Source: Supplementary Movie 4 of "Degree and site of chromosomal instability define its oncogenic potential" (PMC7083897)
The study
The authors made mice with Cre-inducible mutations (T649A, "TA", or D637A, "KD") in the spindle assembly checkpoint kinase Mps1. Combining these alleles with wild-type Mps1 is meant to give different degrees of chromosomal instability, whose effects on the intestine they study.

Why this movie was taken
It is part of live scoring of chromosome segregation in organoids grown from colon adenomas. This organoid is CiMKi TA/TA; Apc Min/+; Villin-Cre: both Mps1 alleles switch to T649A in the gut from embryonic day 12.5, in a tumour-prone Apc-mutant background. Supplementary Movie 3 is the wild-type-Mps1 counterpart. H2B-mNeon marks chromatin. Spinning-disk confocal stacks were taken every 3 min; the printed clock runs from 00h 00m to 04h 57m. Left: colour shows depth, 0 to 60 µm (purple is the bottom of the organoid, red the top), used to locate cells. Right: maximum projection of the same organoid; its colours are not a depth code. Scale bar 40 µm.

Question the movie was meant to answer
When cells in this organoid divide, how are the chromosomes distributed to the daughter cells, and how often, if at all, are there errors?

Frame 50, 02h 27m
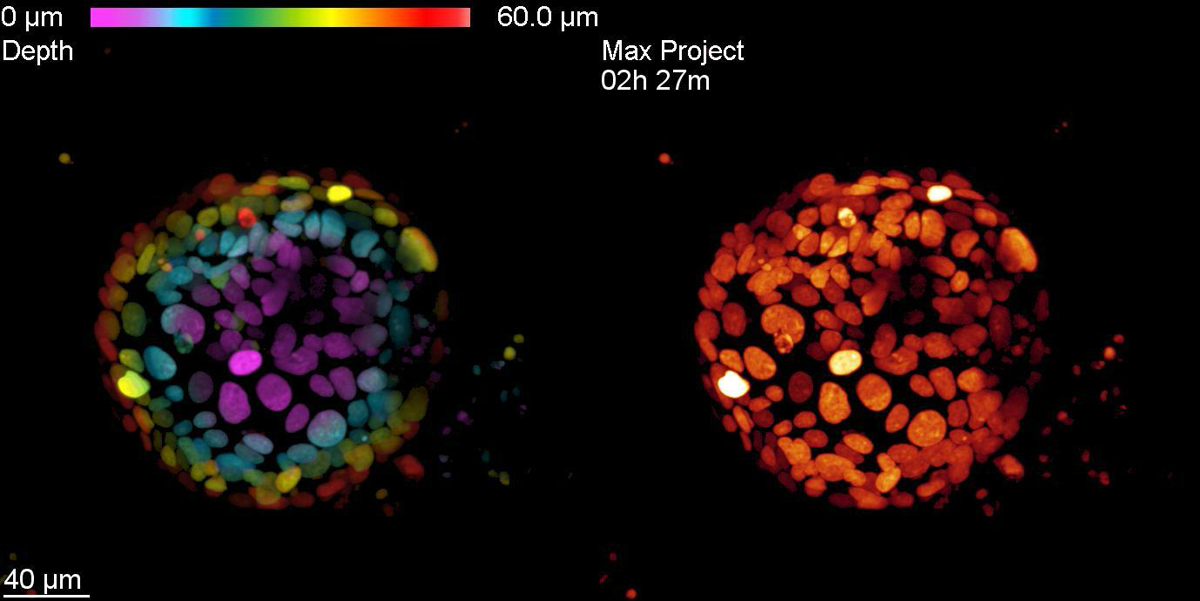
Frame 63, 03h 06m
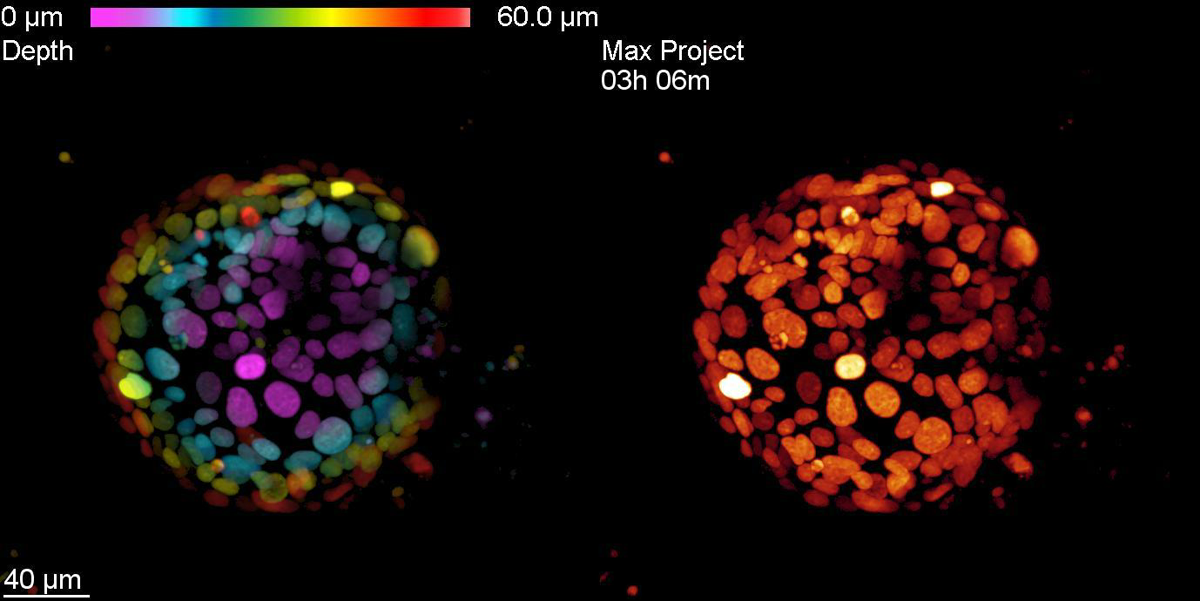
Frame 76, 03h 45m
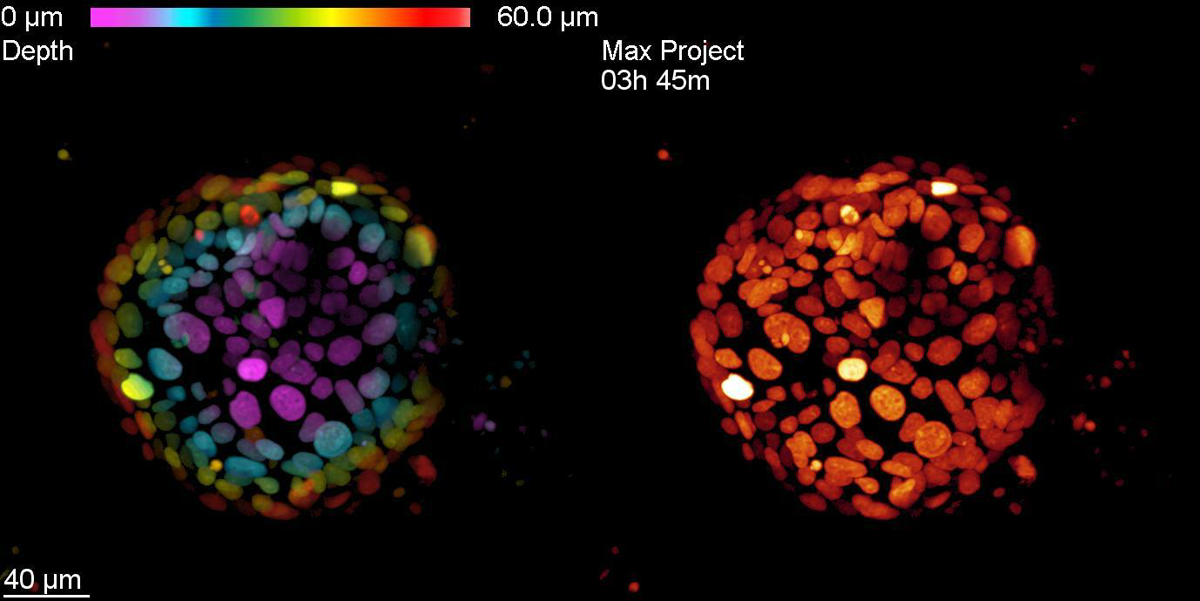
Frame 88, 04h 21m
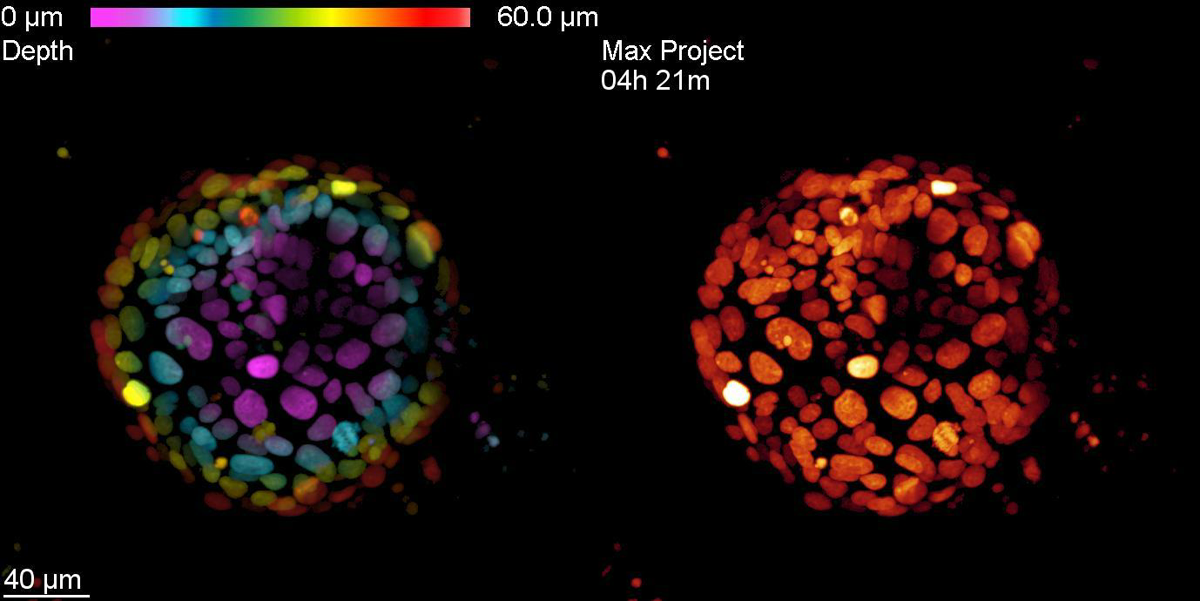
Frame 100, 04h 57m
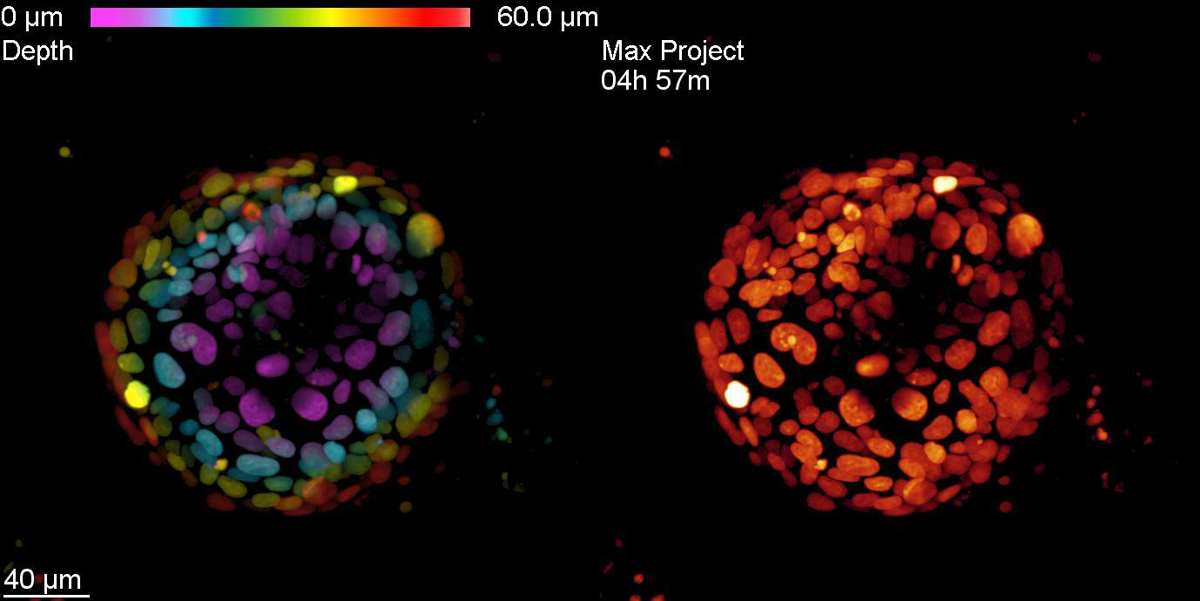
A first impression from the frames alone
Dead-cell chromatin lodges in a living neighbour's nuclear indentation and rounds into several separate bodies. Seen: a nucleus touching the folded one clumps into crescents by about 02h 06m to 02h 12m. From 02h 27m its ragged fragments sit over the folded nucleus. By 04h 21m to 04h 57m they are one bright round body plus several small ones within that nucleus's outline, and the host nucleus has changed from folded to kidney-shaped. The fragments stay with the host for about 2.5 h. Inference: a neighbouring epithelial cell may have engulfed the corpse, and the phagosome may be pressing into its nucleus. The final picture could be mistaken for micronuclei in a snapshot, which matters when chromosomal instability is scored in fixed tissue. The host nucleus was already folded before the death, so the fragments need not have made the indentation.

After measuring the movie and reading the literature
Dying cell's chromatin settles over a neighbour's nucleus
In a mouse colon tumour organoid, one cell dies beside a large folded nucleus and its chromatin shrinks into a bright ball and several smaller ones that stay over that nucleus for about two and a half hours, perhaps because the neighbour swallowed the remains, a clean-up long known in gut lining but not proved here.

Engulfment, the central claim, cannot be tested in these files: there is no membrane, lysosome or caspase signal and no original stack. The one indirect test I could run, whether the remains move with the supposed host, did not support it. Using host regions that exclude the corpse, the ball shifts 4.3-4.4 µm relative to one lobe and 5.7-6.2 µm relative to the other between frames 60 and 100, no less than relative to other nuclei (3.1-8.7 µm). An earlier, favourable number of 1.0 µm came from a window contaminated by the corpse.

The observation itself is real, for one followed death. A small nucleus touching a large folded one is smooth until frame 39, speckled at 40-41, clumped and ring-like at 42-46, then a bright crescent facing the larger nucleus by 46-50. No metaphase or anaphase occurs. This is the usual look of apoptosis. For about 2.5 h afterwards the remains lie over the larger nucleus and end as one ball and roughly four or five small bodies. The ball is 1.7-1.95 times brighter than the host, which a maximum projection cannot produce by overlap.

Depth colours place the debris inward of the host nucleus, about 10-25 µm against 6-8 µm at first, and about 10 against 5-6 at the end. The narrowing and the long stay suit uptake; the inward start suits extrusion. Of five compact bright bodies or groups inspected in this movie, only this one ends within a single nucleus's outline at a nearly matching depth. Others persist for hours in gaps, and one overlaps nuclei at a clearly different depth, showing that overlap alone proves little. I give uptake 0.5 and an unswallowed corpse 0.42.

Pressing into the nucleus is not shown: the notch is there by frames 13-15, before the death, and no dark pocket surrounds the ball.

Other movies: the complete sequence repeats in 0 of 3. One wild-type nucleus carries several bright bodies for 4 h, without its beginning, so the end picture is not confined to the mutant. The fibroblast cultures are not comparable.

The paper's Figs 1-4, review file, movie descriptions and reporting summary, and the text passages read, do not report it; the supplementary figures were not available. Healthy enterocytes swallowing dead neighbours was described in 1992, and chromatin-filled compartments beside enterocyte nuclei in 2024. What remains new is one live record. The micronucleus warning is reasonable but untested.

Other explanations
1) Extruded or intercellular corpse lying over the host without uptake, 0.42. For: inward depth shift, no special co-movement, body B in the same movie overlaps nuclei in projection while much deeper, and bodies A and the bottom-left body sit largely in gaps between nuclei for hours. Against: depth gap narrows late and the fragments stay over the same nucleus. 2) Uptake by a different cell whose nucleus is elsewhere, 0.05: no membranes visible, cannot be excluded. 3) Failed mitosis or micronuclei, 0.02. For: clumping at f41-43 resembles prophase in a segregation mutant. Against: no metaphase or anaphase, ring and crescent stage, lasting hypercondensation, origin in a separate nucleus. 4) Display artefact, 0.01: brightness above the host cannot come from a maximum projection. Separately, deformation of the host by the corpse: the notch came first, the organoid is changing shape, and there is no dark pocket around the ball; cannot tell.

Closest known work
Nearest: PMC1977577 (opened at passages): in mouse intestinal crypts dead cells and fragments are phagocytosed within about 1 h by neighbouring healthy enterocytes, seen by light and electron microscopy. Same proposed process and tissue type; differs in drug-induced death, small intestine, fixed tissue. PMC10837083 (opened at passages): neonatal enterocytes and organoid-derived monolayers take up dying cells; TUNEL-positive compartments adjacent to the nucleus, LAMP1-positive endosomes with chromatin. Same end picture with markers; differs in infection or added dead cells. PMC6695441 (opened at passages): crescent-compressed host nucleus as a cell-in-cell criterion. PMC10381133 (opened at passages): crescent host nuclei and cell-in-cell structures in colorectal cancer. PMC6400930 (opened at passages): live zebrafish epithelial stem cells engulf apoptotic bodies. PMC2063142 (abstract opening only). A search for engulfed bodies mistaken for micronuclei gave nothing direct. What is left as new: a 2.5 h live chromatin record of one corpse over one folded nucleus in an adenoma organoid.

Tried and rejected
Co-movement as evidence of attachment: first result (5.0 +/- 0.44 µm, net 1.0 µm) rejected, because the host window included the body's edge; body-free windows give 4.3-4.4 µm net, while pairs of control landmarks without the body range from 1.0 to 12.9 µm. Distance SD does not separate host from neighbours either (R lobe 0.46-0.67, L lobe 0.38-0.60, upper neighbour 0.58, distant nucleus 0.54). Host segmentation merged with the corpse after f43, so solidity and area are not used. Bright-component analysis after f84 failed because the reference box fell off the nucleus. DoG spot count has background 1-4 and several hits per body; the movie-wide detector mostly found bright living nuclei, so it is not a census. No dark halo around the ball: profiles fall to host level, about 260-300. Blended depth colours are uncertain by several µm.

